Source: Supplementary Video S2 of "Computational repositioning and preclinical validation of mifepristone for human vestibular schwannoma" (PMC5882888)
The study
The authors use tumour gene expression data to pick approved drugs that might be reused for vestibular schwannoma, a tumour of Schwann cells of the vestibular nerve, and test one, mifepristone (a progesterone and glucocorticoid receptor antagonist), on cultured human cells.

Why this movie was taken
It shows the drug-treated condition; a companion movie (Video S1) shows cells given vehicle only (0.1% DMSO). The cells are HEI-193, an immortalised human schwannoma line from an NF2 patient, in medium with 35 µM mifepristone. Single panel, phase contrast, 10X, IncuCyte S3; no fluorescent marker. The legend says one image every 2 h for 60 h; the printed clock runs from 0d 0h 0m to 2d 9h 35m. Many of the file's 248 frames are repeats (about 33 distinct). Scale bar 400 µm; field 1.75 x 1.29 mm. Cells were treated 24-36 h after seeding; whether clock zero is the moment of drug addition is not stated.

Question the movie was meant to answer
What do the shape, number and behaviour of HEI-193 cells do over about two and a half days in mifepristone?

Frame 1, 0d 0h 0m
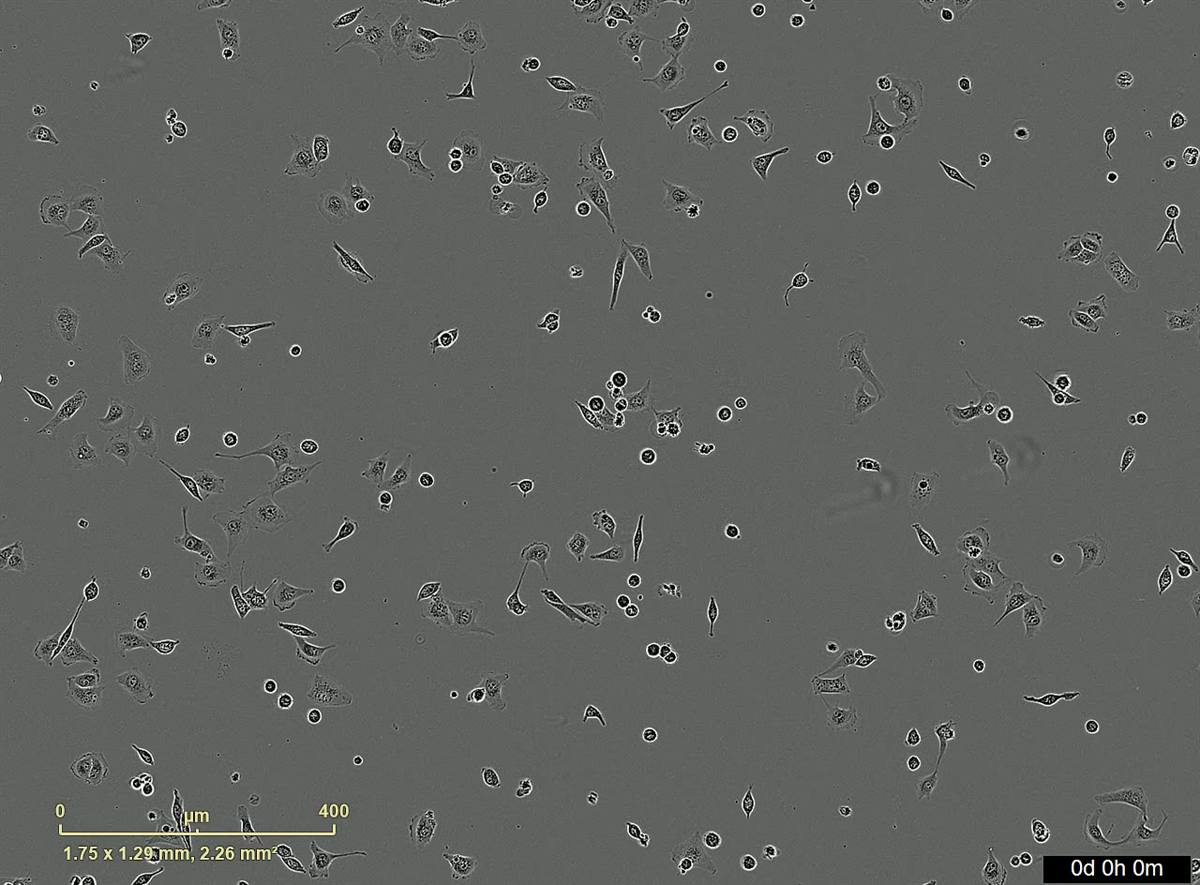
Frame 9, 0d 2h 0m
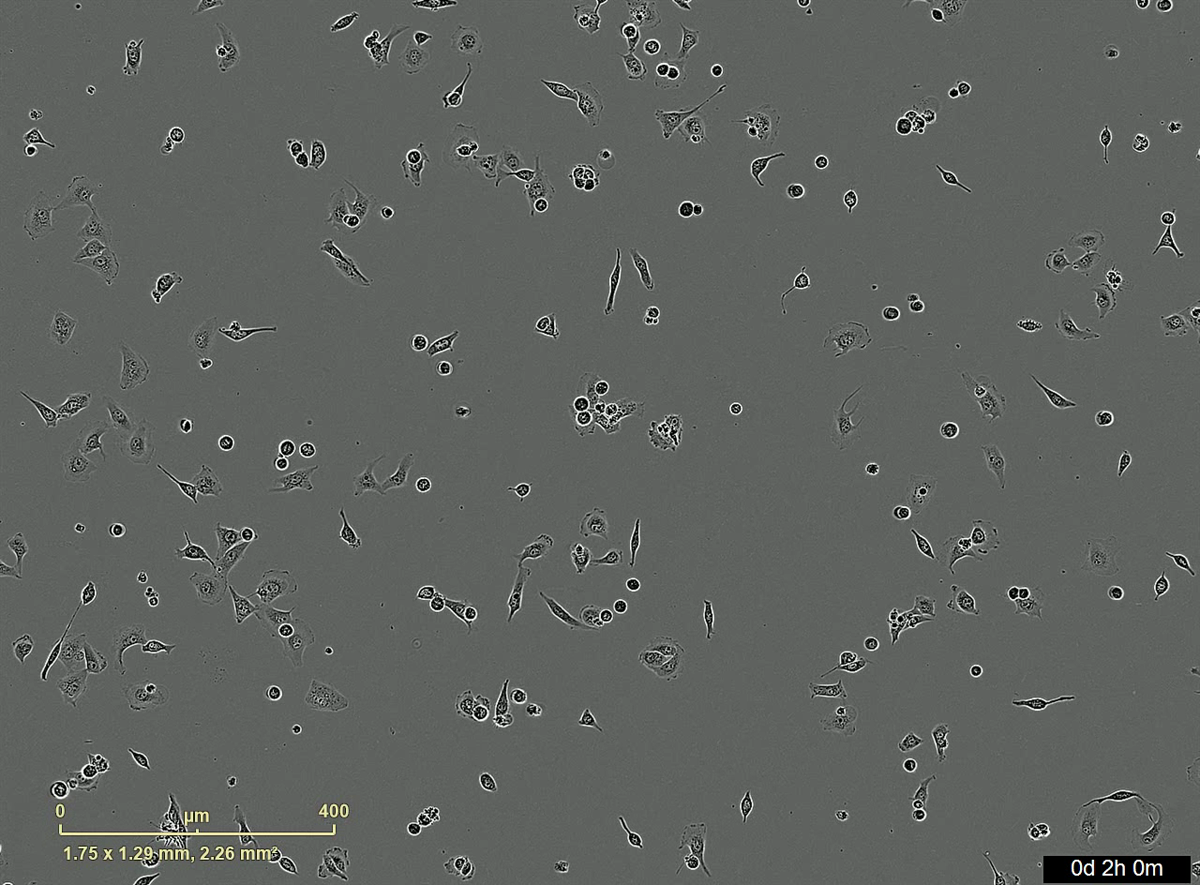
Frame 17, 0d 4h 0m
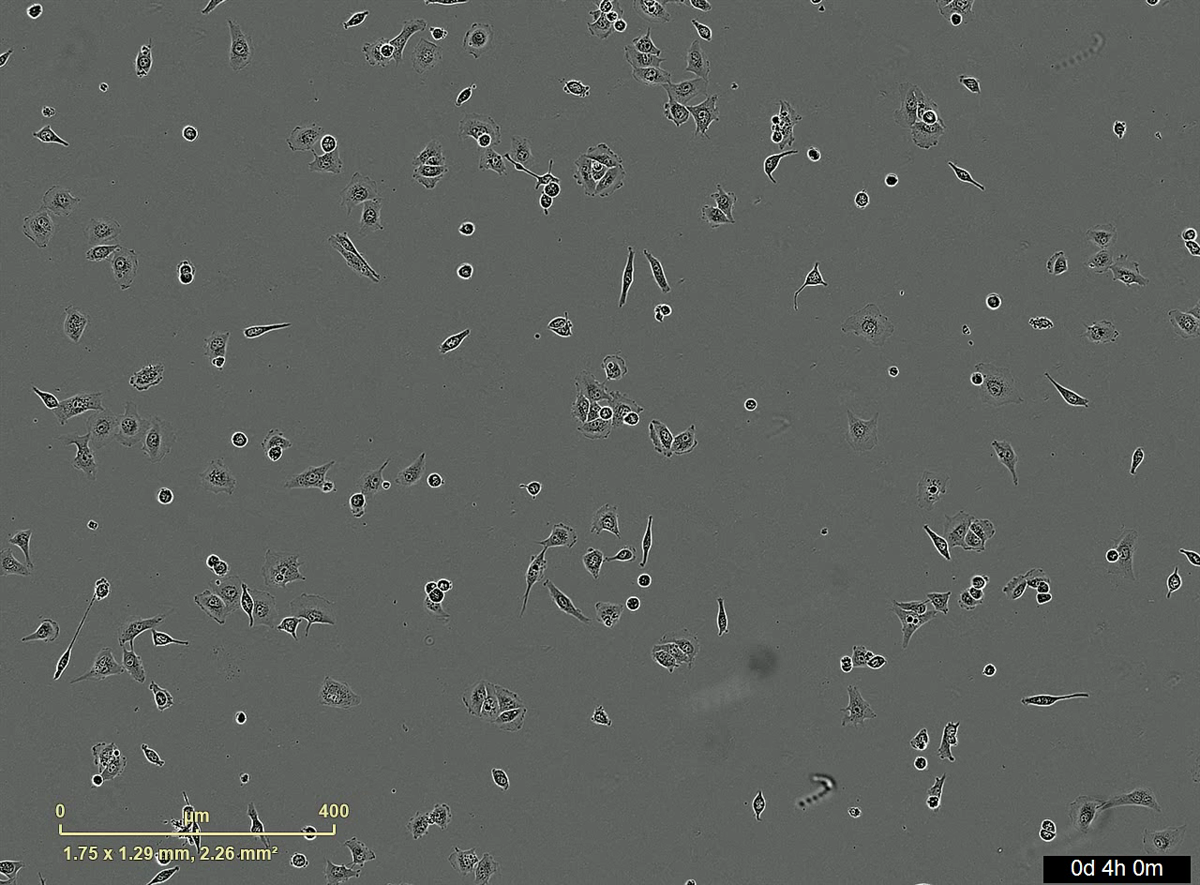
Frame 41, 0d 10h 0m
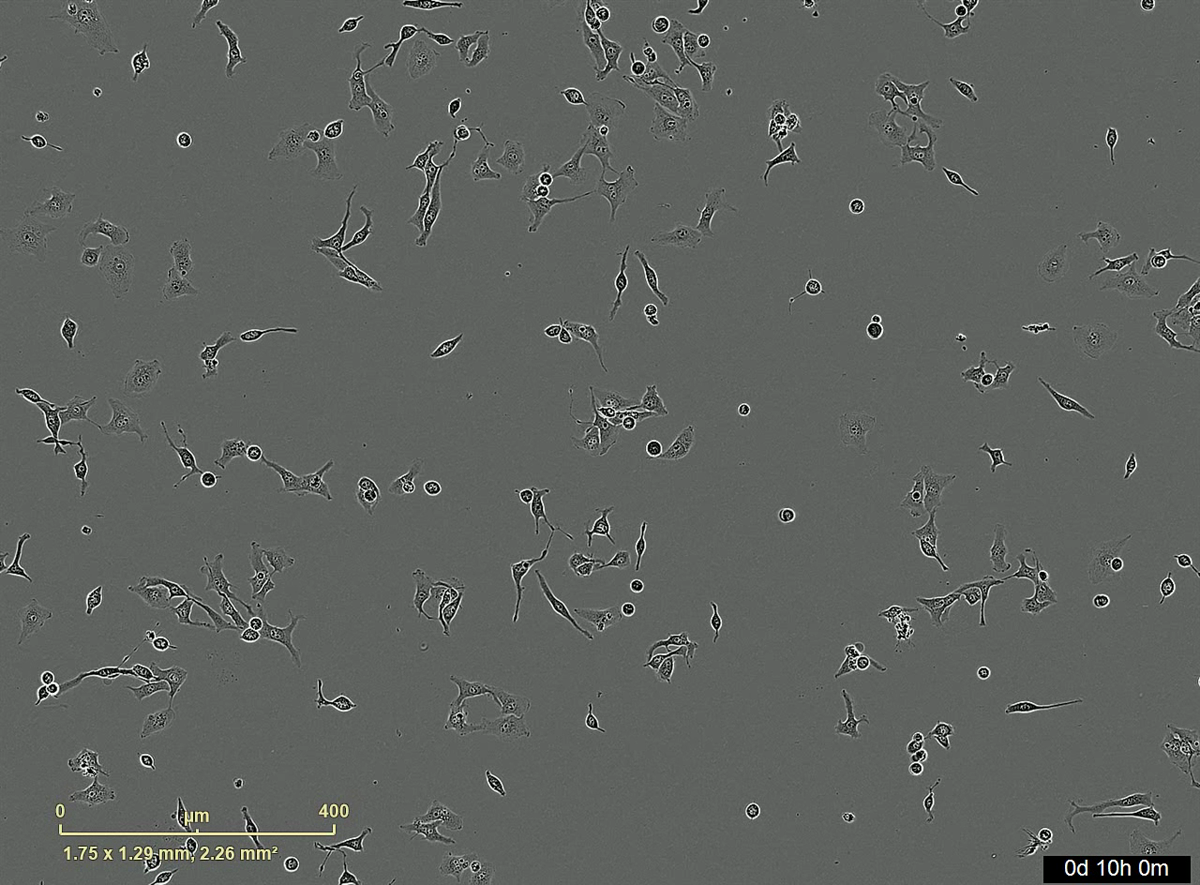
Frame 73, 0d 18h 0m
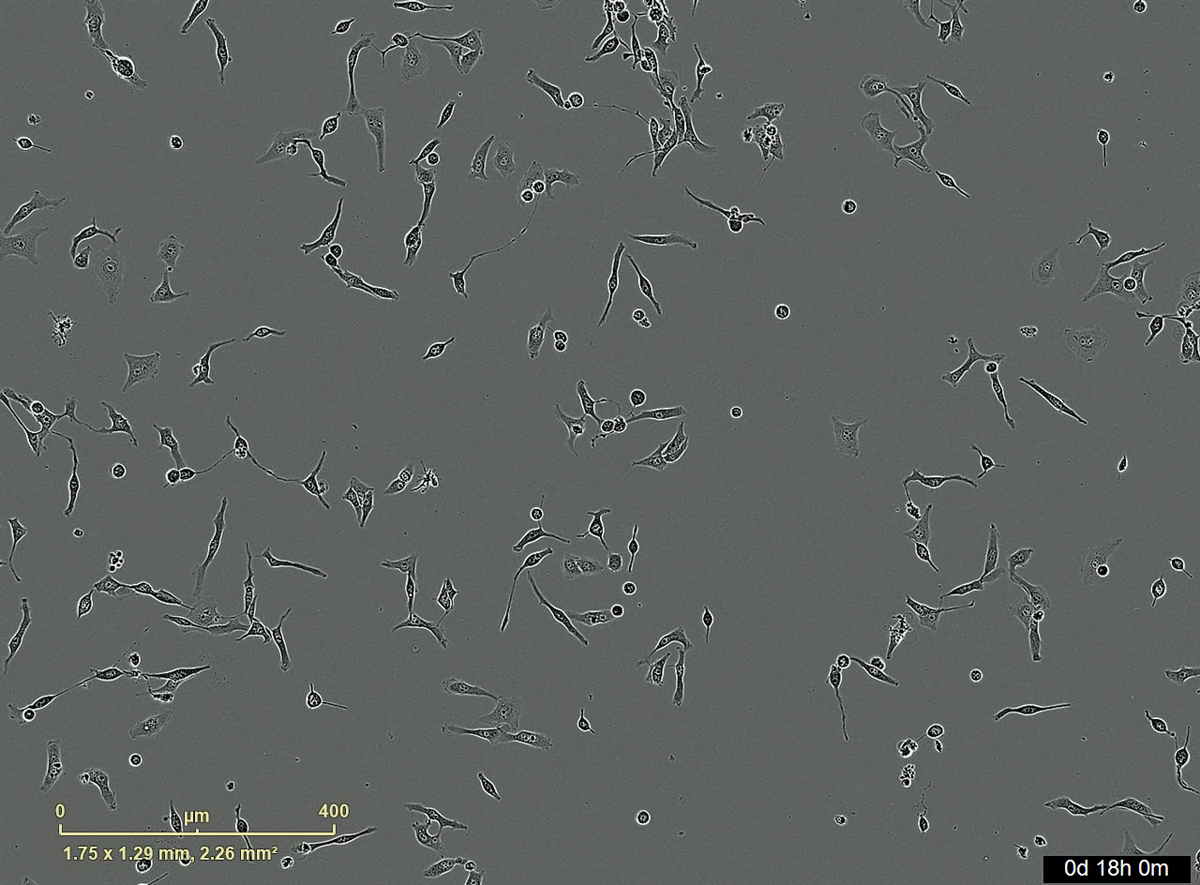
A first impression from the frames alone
Apparent divisions seem concentrated in the first four hours, then become rare, slow and incomplete. Seen: at clock 0 two flat neighbours lie above the paired spindles. At 2 h a tight clump of about four round bodies occupies that place, and at 4 h a rosette of about four flat cells. To the right, a flat cell gives way to a dark round pair at 2 h and two flat neighbours at 4 h. A lobed clump below becomes two flat cells by 4 h. Later in the same region I find one similar sequence at about 8-14 h and one round cell that persists through two images (1d 11h 35m and 13h 35m), becomes a pair and ends as one cell. Inference: cells already committed to division when the drug arrived may finish, after which entry into mitosis stops, as expected for G1 arrest. The notes read the early clumps mainly as attaching cells; flat cells preceding two of them favours division. Drifting round cells could imitate the sequence across 2 h gaps, and this is one hand-picked region.

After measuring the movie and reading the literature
Drug-treated tumour cells divide early, then nearly stop
In one film of human schwannoma cells in mifepristone, divisions in the first six hours were about as many as in the untreated film (9 against 11 clear cases in half the field), a few more followed up to about 12 hours, and later ones were rare (0 clear against 16 in two later windows); why they stop was not tested.

What decides when a drugged cell stops dividing? A cell that has begun copying its DNA often finishes even when entry to the cycle is closed. The first reader saw that here: divisions in four hours, then almost none. The cause cannot be tested in this film: no nuclear marker, no recorded drug time, one drug well. The paper's own DNA-content assay at 72 h shows no G1 build-up, against the reader's mechanism.

The early divisions are real, 2 of the reader's 3. One flat cell becomes a dark pair and then two flat neighbours; two flat cells become a ball and a rosette of four. The third is doubtful: the clump already carried round bodies, and one of its products divides again at 10-12 h.

I then scored 8 of 16 tiles in each film with labels hidden. At 0-6, 12-18 and 24-30 h, clear divisions were 9, 0, 0 in drug and 11, 10, 6 in vehicle (Fisher p = 0.002). With ambiguous cases the counts are 11, 2, 2 against 14, 13, 11 (p = 0.03). If every ambiguous late drug case counts and no vehicle one does, p = 0.18. Vehicle divisions per covered area also fall, from 5.9 to 2.0 per 10%, so some decline needs no drug. I had seen the drug film before scoring. A second drug pass, only 18 of 48 strips, gave 4 divisions in 2 early strips, 2 in 5 strips at 8-14 h and none in 11 later strips.

So the pattern stands in a narrower form: early divisions about as many as in vehicle, a tail to about 12 h rather than four (3 clear divisions with rounding at 6, 8 and 10 h), then few. The tail suits cells finishing S, G2 and mitosis, but that is inference. Low BrdU and reduced Cdk2 activity in ten other lines fit a block before S phase; unchanged phase fractions fit arrest in several phases.

'Slow and incomplete' rests on one late cell: round in two images, then a pair, then one broad cell. A lost daughter is possible, nuclei were not resolved, and no vehicle durations were measured.

The paper already reports flat confluence and low BrdU. Nearest known is PMC3125282: growth inhibition by mifepristone, with G1 accumulation in only four of ten lines. What is left as new is the timing, in one film.

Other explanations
1. Arrest or slowing in several phases. FOR: Fig S2D, unchanged phases with low BrdU; six of ten other lines do not accumulate in G1. AGAINST: divisions up to 12 h argue against an immediate G2 block. Untested here. 0.4.

2. A division burst shared by both wells (recovery from plating or medium change). FOR: 11 early vehicle events, and the vehicle rate per area falls later. AGAINST: the later near-absence is in drug only. As a contributor 0.35; as the whole explanation 0.06.

3. Floating cells landing imitate division. FOR: many drifting round cells; 1 of the reader's 3 events is better read this way. AGAINST: several sequences start from a flat attached cell and end as two like neighbours. For most early events 0.08.

4. Late divisions missed because elongated cells overlap or round less. FOR: 4 ambiguous late cases, dense chains, 30 of 48 second-pass strips unseen. AGAINST: 0 clear in 11 viewed late strips. 0.12.

5. Late divisions balanced by death or detachment. FOR: blebbing cells and debris; floaters lost about 30 h. AGAINST: no clear late pairs. 0.05.

6. Well or field difference rather than drug (one field per condition). AGAINST: the paper's replicated confluence and BrdU agree in direction. 0.05.

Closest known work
NEAREST, opened: PMC3125282. Same drug, ten cancer lines, 72 h: growth inhibition, Cdk2 activity reduced in all, G1 accumulation in four and not in six. Differs: fixed timepoints, no film, no schwannoma.
PMC5882888 (source, opened): same film; outcome only, no division timing, no phase change.
PMC3562154 (passages opened): arrest with long thin shape, reversible in three of four lines; the passages found contain no time-lapse or mitosis result.
PMC7653349 (abstract only): Cdk4/6 inhibitors arrest cells and allow synchronous release; different drug.
PMC6251932 (opened): author-name correction only.
LEFT AS NEW: only the timing, i.e. early divisions at about the vehicle number, a tail to about 12 h, then few, in one schwannoma film. Seven searches gave no hourly division count in mifepristone; they cover openly licensed titles and abstracts only.

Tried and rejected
Four-hour cut-off: rejected (3 clear divisions with rounding at 6-10 h). Lower clump as a division: not accepted. 'Slow' late mitosis: not supported, no vehicle comparison made. Textured area as cell number: cannot separate spreading from division; used only as a proxy. A Poisson expectation of 13 late drug events at the vehicle rate per area is not used as a p value, because it ignores uncertainty in the vehicle count. Second label-hidden pass: stopped at 18 of 48 strips by the picture limit. Unblinded looks at the drug film at 30-42 h (four images, y 0-780) and 47.6-57.6 h (y 0-640) found no clean division except the late event E; these are not independent of my expectation. 'Arrest in G1' as stated by the reader: not accepted.

